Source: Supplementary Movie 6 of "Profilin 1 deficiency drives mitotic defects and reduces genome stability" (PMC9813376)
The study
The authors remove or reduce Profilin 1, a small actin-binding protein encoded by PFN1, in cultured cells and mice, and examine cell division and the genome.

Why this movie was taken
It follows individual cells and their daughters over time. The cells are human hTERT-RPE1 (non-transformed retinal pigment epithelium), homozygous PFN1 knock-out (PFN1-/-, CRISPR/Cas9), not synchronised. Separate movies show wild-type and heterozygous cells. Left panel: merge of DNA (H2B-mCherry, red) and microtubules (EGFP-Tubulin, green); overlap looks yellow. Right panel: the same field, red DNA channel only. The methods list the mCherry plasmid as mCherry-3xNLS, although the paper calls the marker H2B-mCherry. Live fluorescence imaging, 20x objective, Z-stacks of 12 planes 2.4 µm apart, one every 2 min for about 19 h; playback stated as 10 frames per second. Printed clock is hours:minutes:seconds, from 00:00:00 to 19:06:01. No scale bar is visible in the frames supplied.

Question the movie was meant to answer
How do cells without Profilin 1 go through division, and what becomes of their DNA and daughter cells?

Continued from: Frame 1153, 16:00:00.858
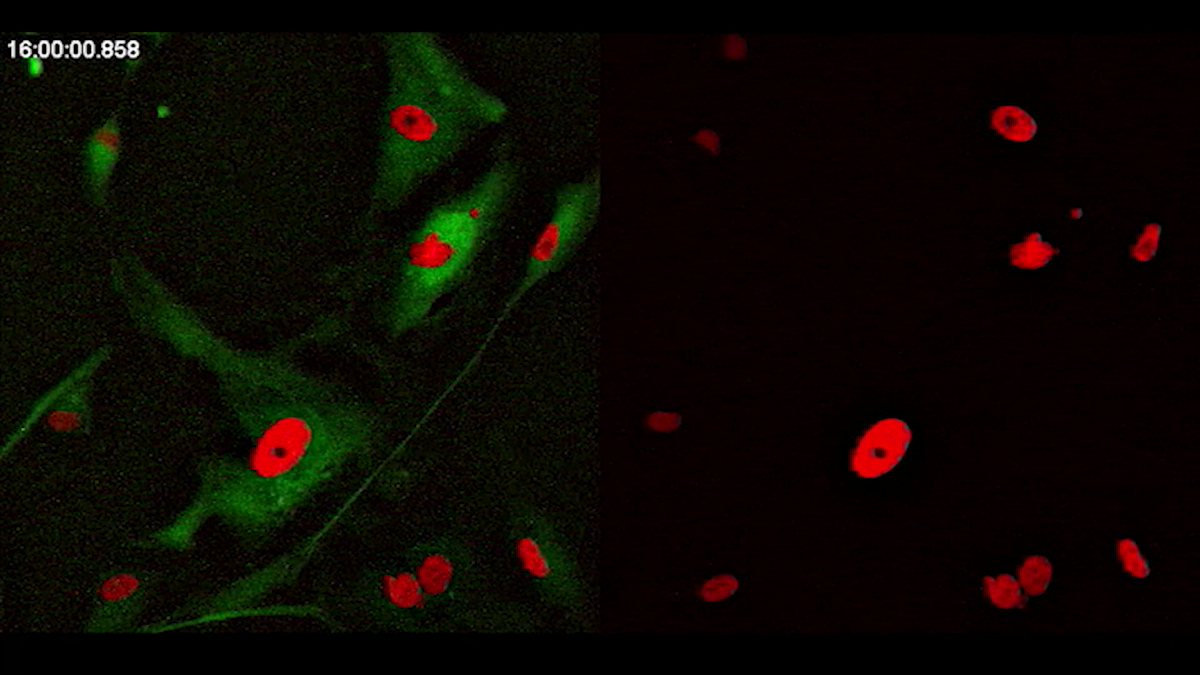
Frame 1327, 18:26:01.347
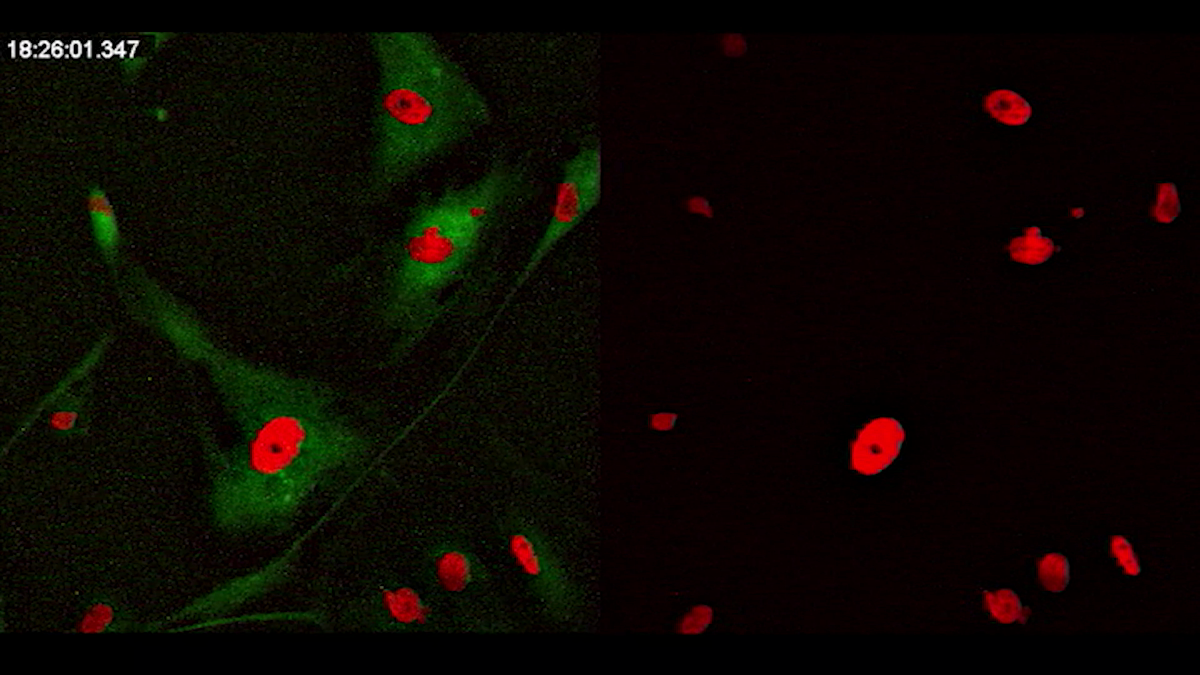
No cell enters mitosis in this interval, so it tests how lasting the earlier outcomes are. The slipped cell keeps its probable micronucleus and a bud on its main nucleus, more than 11 h after the fragment separated. Its tubulin signal dims as its ragged margins spread, consistent with flattening in a surviving interphase cell.

The first sister nuclei part again, with a clear gap by 17:12 that widens by 18:26, so my strengthened binucleate reading was premature. The lower one keeps its bud.

The third cell's lower daughter migrates well away from its sister, making completed abscission likelier. Its nucleus does not shrink but bends into a hooked, crescent-like shape from about 17:00, perhaps through squeezing in the narrow body. Segregation without a visible bridge therefore does not guarantee a smooth daughter nucleus.

The cell with the very large nucleus retracts its lower foot by about 17:12 while its nucleus stays in place. Another nucleus, in a thin cell at the left edge, shrinks by about a quarter and becomes more compact, which could be compression, tilting or early death. The migrating cell still advances, trailing its thread.

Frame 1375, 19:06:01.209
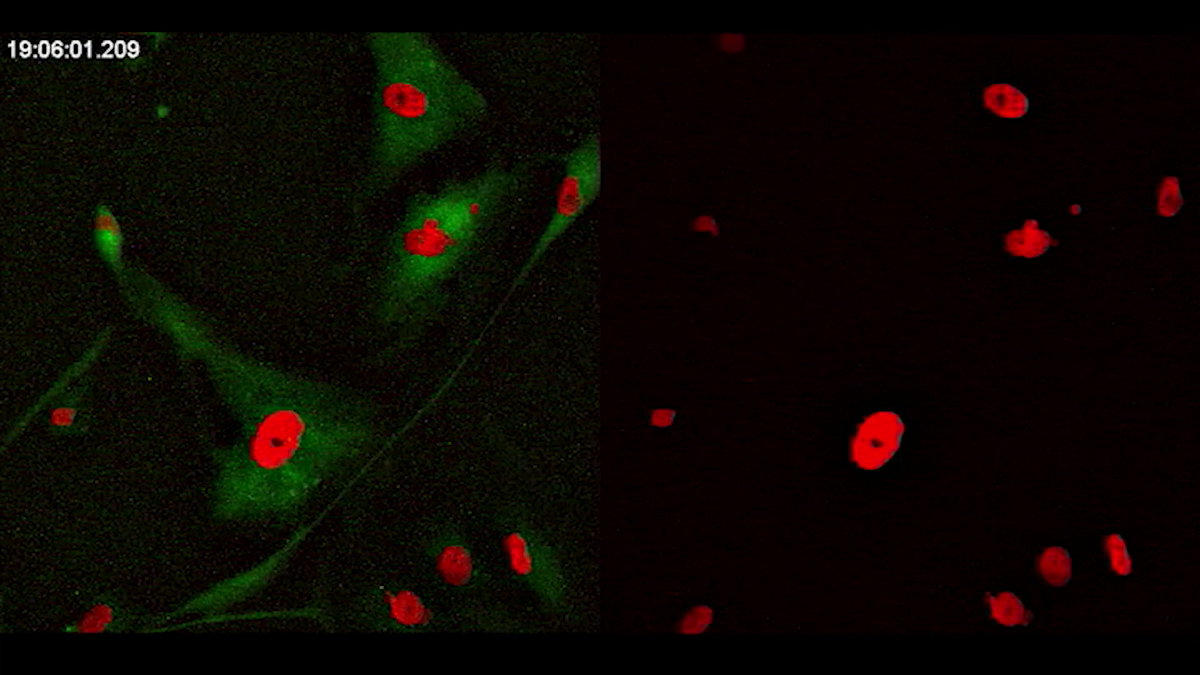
The survivors of the earlier divisions stay in interphase to the end of the movie, and no cell enters mitosis. The slipped cell keeps its probable micronucleus about 12 h after that fragment separated. Its main nucleus retains its bud and carries a smaller side projection, only hinted at by 18:26, so the mispackaged chromatin is not being restored to a smooth nucleus. Its main nucleus now covers about twice the area it had just after the fragment separated, which fits decondensed chromatin in a living, spread cell.

The third cell's lower daughter shifts toward the large-nucleus cell's process while its small nucleus keeps its crescent-like shape, probably squeezed or tilted within its narrow body. The compact nucleus at the left edge does not fragment, which weakly disfavours early death. The first sister nuclei remain separate, with the lower one irregular, leaving binucleation unresolved.

Across three divisions, Profilin 1 loss therefore accompanies a chromatin bridge that broke, prolonged arrest with probable slippage, and a long wait with misaligned DNA before clean-looking segregation. Three cells cannot establish the loss as the cause; that needs many scored wild-type and rescued divisions.

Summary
In mitosis, condensed chromosomes attach to a microtubule spindle and the checkpoint delays anaphase until they are attached. An actomyosin cortex rounds the cell and a contractile ring cleaves it. Profilin 1 supplies actin to formins for both structures.

Three cells without it went wrong in different ways. The first entered anaphase by 0:02 and furrowed by 0:10–0:12 with a chromatin bridge (0:04–0:12) that broke by 0:14. Its tail stayed on one nucleus and became a lasting point or bud. The sister nuclei parted and met repeatedly, so separate daughters were never proven.

The second looked mitotic by 0:50 but did not finish rounding until about 2:36. Without normal anaphase it held condensed chromosomes until about 8:10, bulged violently at 6:44–7:04 while shedding a DNA piece, then elongated by 10:38. Its chromatin then covered about twice the area. This is probably slippage into a lobed nucleus plus a micronucleus, both kept to 19:06.

The third condensed by 11:22–11:30 and formed a plate by 11:58, but a little DNA stayed off it from 11:38 to about 12:34. Anaphase began at 12:58, soon after that DNA joined the plate. Its daughters stayed linked until about 15:50 and had moved apart by 16:00.

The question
The movie answers partly. Cells without Profilin 1 can segregate chromosomes and furrow (0:02–0:12; 12:58–13:38), but each division seen was abnormal: a broken bridge and misshapen daughter nucleus (0:04–0:14 onward), a failed mitosis with a probable micronucleus (0:50 to about 8:10; 6:46–7:12; 19:06), and a delay with misaligned DNA (11:38–12:48). The third cell took about 95 min from condensation to anaphase; four divisions in the companion wild-type movie took roughly 20–30 min. Failed cytokinesis after anaphase is not shown: the first pair's status stays unresolved, and the third pair probably separated. With three divisions and no actin label, neither frequency nor cause can be assigned. Many scored divisions and a Profilin 1 rescue are needed.

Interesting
1. The second cell left a DNA-free lobe on a thread, then reabsorbed it (1:10–2:36). Adhesions may have released slowly, or the cortex may have been weak. I am confident of the reabsorption, not the cause. Imaging actin and paxillin, with cortical stiffness measurements, in wild-type, knock-out and rescued cells would separate these.

2. Large lobes erupted just as a DNA piece was drawn out of the main mass (6:44–7:12), then merged. Contractility therefore probably remains, and this may have been a failed attempt at mitotic exit. I am confident of the timing and moderately confident of the meaning. Cyclin B and myosin reporters would show whether exit had begun; a caspase reporter would test for apoptosis.

3. The first division's bridge tail can be followed from 0:14 into the knob and then the bud on the lower nucleus, which later also carries a dimmer lobe on its far side (clear from about 8:20). I am fairly confident that the bud holds bridge DNA; the dimmer lobe could be an attached micronucleus or a weak envelope bulging. Higher-resolution imaging of chromatin and lamins from anaphase onward, with cGAS to detect rupture, could tell.

